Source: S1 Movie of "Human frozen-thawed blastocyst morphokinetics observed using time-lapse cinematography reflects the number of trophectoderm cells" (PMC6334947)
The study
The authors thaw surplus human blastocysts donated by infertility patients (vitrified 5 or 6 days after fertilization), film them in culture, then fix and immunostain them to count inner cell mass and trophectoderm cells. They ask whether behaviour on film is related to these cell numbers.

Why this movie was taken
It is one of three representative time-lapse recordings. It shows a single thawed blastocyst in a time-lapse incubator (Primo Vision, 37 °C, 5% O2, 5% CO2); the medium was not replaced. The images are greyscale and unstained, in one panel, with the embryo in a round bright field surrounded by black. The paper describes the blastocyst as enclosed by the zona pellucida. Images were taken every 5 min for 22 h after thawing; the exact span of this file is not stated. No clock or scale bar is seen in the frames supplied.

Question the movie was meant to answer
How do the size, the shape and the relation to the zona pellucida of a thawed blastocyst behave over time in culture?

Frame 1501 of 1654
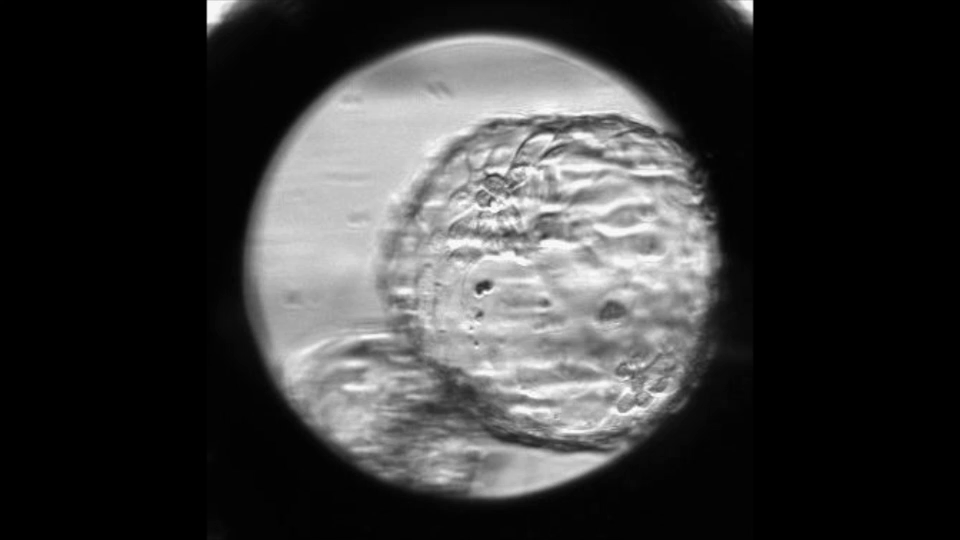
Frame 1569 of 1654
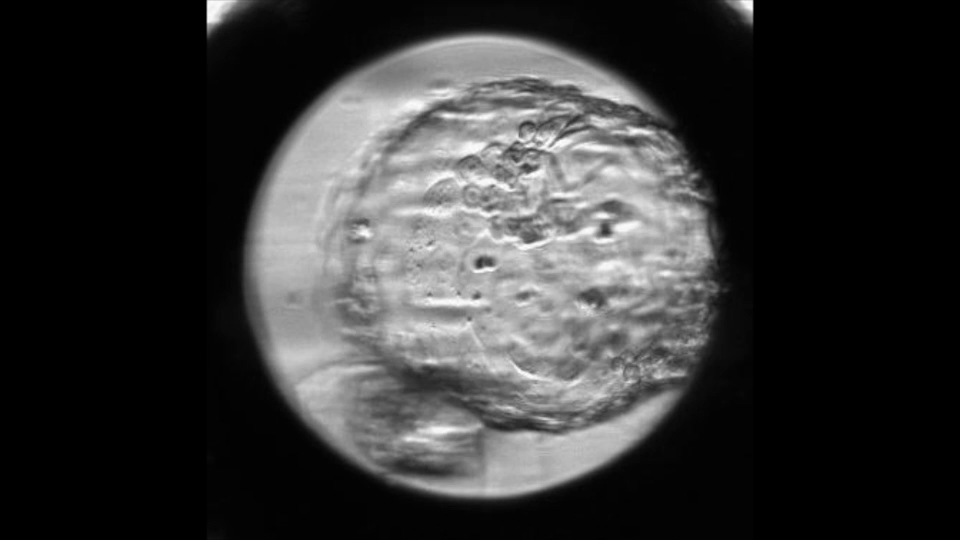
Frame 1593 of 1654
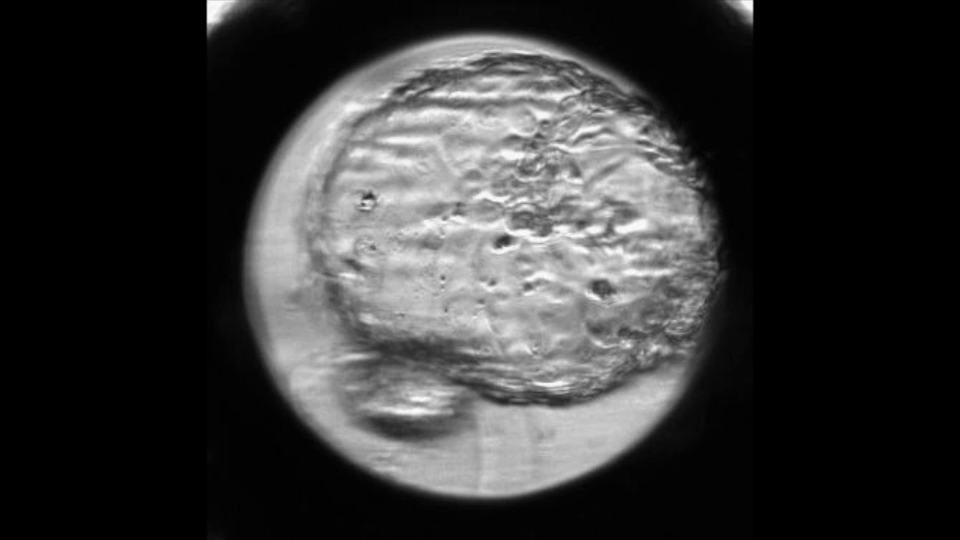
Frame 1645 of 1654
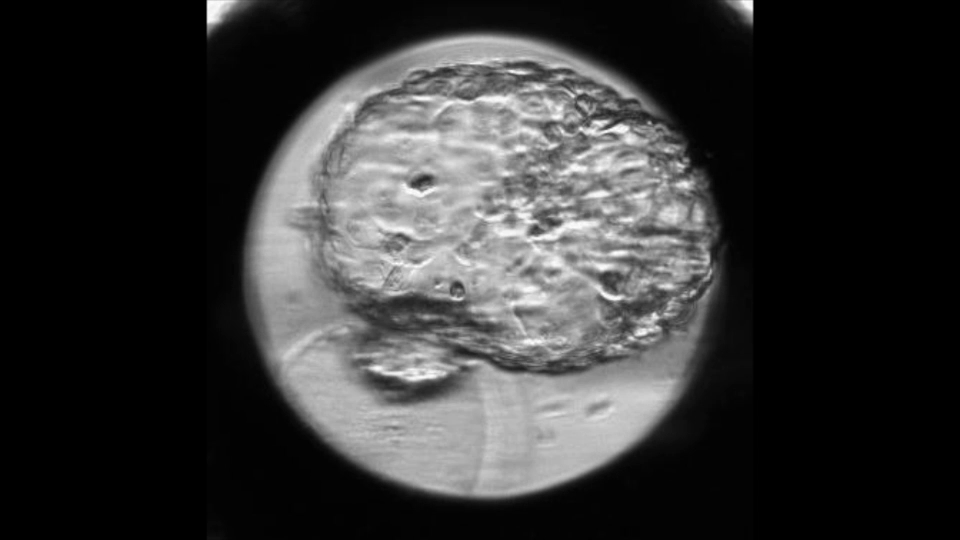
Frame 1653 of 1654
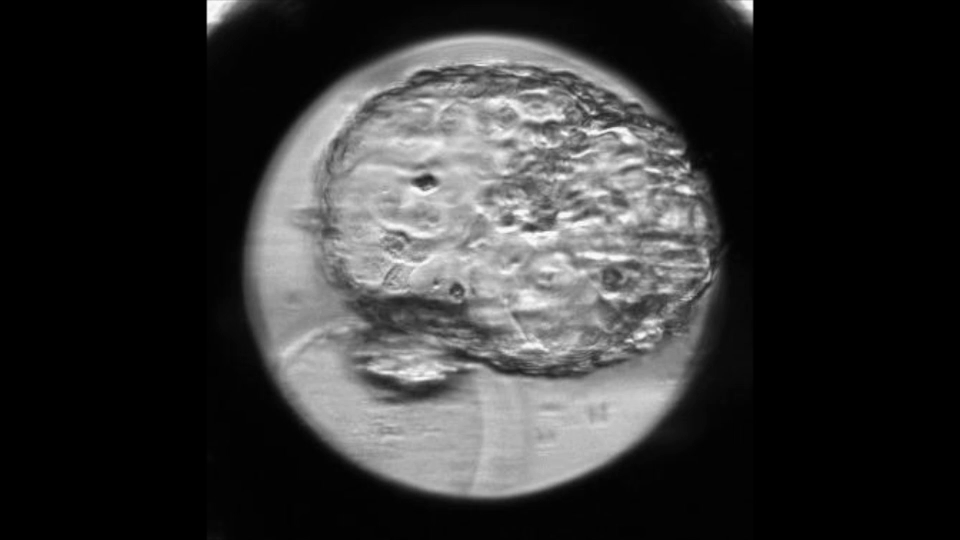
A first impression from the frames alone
A slow stalemate turns into rapid emptying of the zona, possibly a two-balloon instability. Seen: the body inside the zona persists for most of the movie, then between about frames 1511 and 1605 (little more than 1 h) its contents shrink to a small remnant while the hernia enlarges quickly. Inference: with a connected cavity, pressure falls as radius grows at equal wall tension (Laplace), so a hernia wider than the body can draw fluid from it once the inner sheet detaches from the zona. A neck that widens or frees a jammed cell mass could act as the trigger. This would make final escape a passive mechanical switch rather than continued pumping.

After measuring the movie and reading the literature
Human embryo empties most of its shell quickly
In one human embryo that had spent hours as a dumbbell half inside and half outside its shell, most of the inside part emptied in about 75-85 minutes while the outside part swelled. The cause was not seen, and the outside part being larger was not enough by itself to start it.

A thawed human blastocyst pushes a bubble of trophectoderm through a hole in its zona and becomes a dumbbell. The first reader proposed that, after a stalemate, the inside part empties suddenly because two joined balloons of unequal size are unstable.

Two tests that this needs cannot be run: the neck is covered by the hernia when it matters, and pressure was not measured. A third, whether size ratio predicts the switch, came out against it. The hernia was 1.3 times the radius of the inner lobe at frame 859, some 9 h earlier. It was also larger at frame 1327 than at 1501 (22.7 against 19.7 Mpx3), yet emptying followed only the second.

The emptying itself is seen, once, in one embryo. With one new image per six frames, frames 1501-1603 are about 85 min. The textured share of the uncovered region falls from 0.75 to 0.47. Covering by the hernia accounts for part of the early fall. After frame 1549 the uncovered area grows again and is clear space inside a persisting zona outline. A remnant stays attached, so final escape is not shown.

There was no stalemate. The hernia contracted and re-grew repeatedly, and the emptying came during a re-expansion. Its growth rate doubled by hand measurement and tripled by automatic fit. Fluid passing from the inner lobe could supply about half to four fifths of the gain; the inner volume is too uncertain to say how much pumping was also needed.

In 3 of 3 earlier contractions where both lobes are visible, the hernia fell to 0.60-0.73 of its volume within 15 min and the inner lobe did not shrink (0.98, 1.18, 1.15; the rises reflect defocus and clipping). That fits a closed neck, but also an inner sheet stuck to a stiff zona. I favour, as inference, a neck that gave way or a sheet that peeled off. Ordinary widening of the opening is the main rival.

The paper plots none of this. Its Fig 9a, paired with this movie, shows a large trophectoderm lobe and a small lobe with the Oct4-positive cells. The same university reported in mouse outside-only collapses and an '8'-shaped embryo that became 'U'-shaped and hatched within 2 h. This is a human case of that course. The other two movies form no large hernia and cannot test it. Neck width followed through the switch in many embryos would decide.

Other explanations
1. Two-balloon (Laplace) instability set off by relative size: about 12%. For: the volume budget allows transfer. Against: the hernia/body radius ratio was already 1.30 at frame 859, about 9 h before. Using the inner outline at 877, it was about 1.45 at frame 1327 and 1.38 at 1501, so the larger ratio was not followed by emptying (inference; inner size assumed constant). A pressure difference could still drive flow once a neck opens.
2. Continued pumping and ordinary re-expansion, with the inner lobe pulled out as the zona opening widens: about 28%. For: the emptying lies within a re-expansion, and the mouse '8' to 'U' change finishes as fast. Against: growth speeds up as the inner lobe empties. Not well separated from the best explanation, since the neck is hidden.
3. Leak or collapse of the inner lobe to the outside: about 8%. For: contractions are frequent. Against: it takes over an hour, while 3 of 3 measured contractions took 10-15 min and spared the inner lobe.
4. Tilt, defocus or covering alone: about 4%. For: defocus and covering are real. Against: clear space within the zona outline while the uncovered area grows.
5. Confinement by the well wall as main cause: about 3%. The dumbbell already spans the well at frame 901, so it may contribute, but emptying came about 8 h later.

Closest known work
Nearest: PMC5383253 (opened in passages). Mouse, same university and imaging system. Outside collapse in nearly 85% of '8'-shaped hatchers and no inside collapse; one embryo '8'-shaped at 90 h 45, 'U'-shaped at 117 h 57, fully hatched at 119 h 47. It also says outside collapse is confirmed in earlier human videos. Same: long dumbbell, outside-only contractions, finish under 2 h. Left as new: rough volumes of both lobes in one human embryo, and emptying not following the largest size ratio.
PMC5760060 (opened): human '8'-shaped blastocysts with ICM trapped at a small hole; static.
PMC4682972 (opened): mouse '8' and 'U' hatching and how often each completes.
PMC5911372 (opened): mouse; gradual hatching over about 42 h in fertilised embryos, sudden exit in parthenotes after the zona breaks.
Searches for a two-lobe pressure or instability model found none in the openly licensed papers searched.

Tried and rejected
Texture segmentation of the silhouette and fixed-threshold edges took in the field rim or background and were not used. Automatic ellipses before about 1393 and after about 1600 were rejected because points fell on the inner lobe, zona or debris. Gain-boosted views did not show a clear hernia edge behind the wall. Duplicate frames do not explain the event. Inner lobe during the 1327-1345 contraction could not be measured (cut by the field). Neck width during emptying could not be measured. An earlier wording that the excess growth equals prior pumping was withdrawn, because the inner volume in a check is too uncertain.

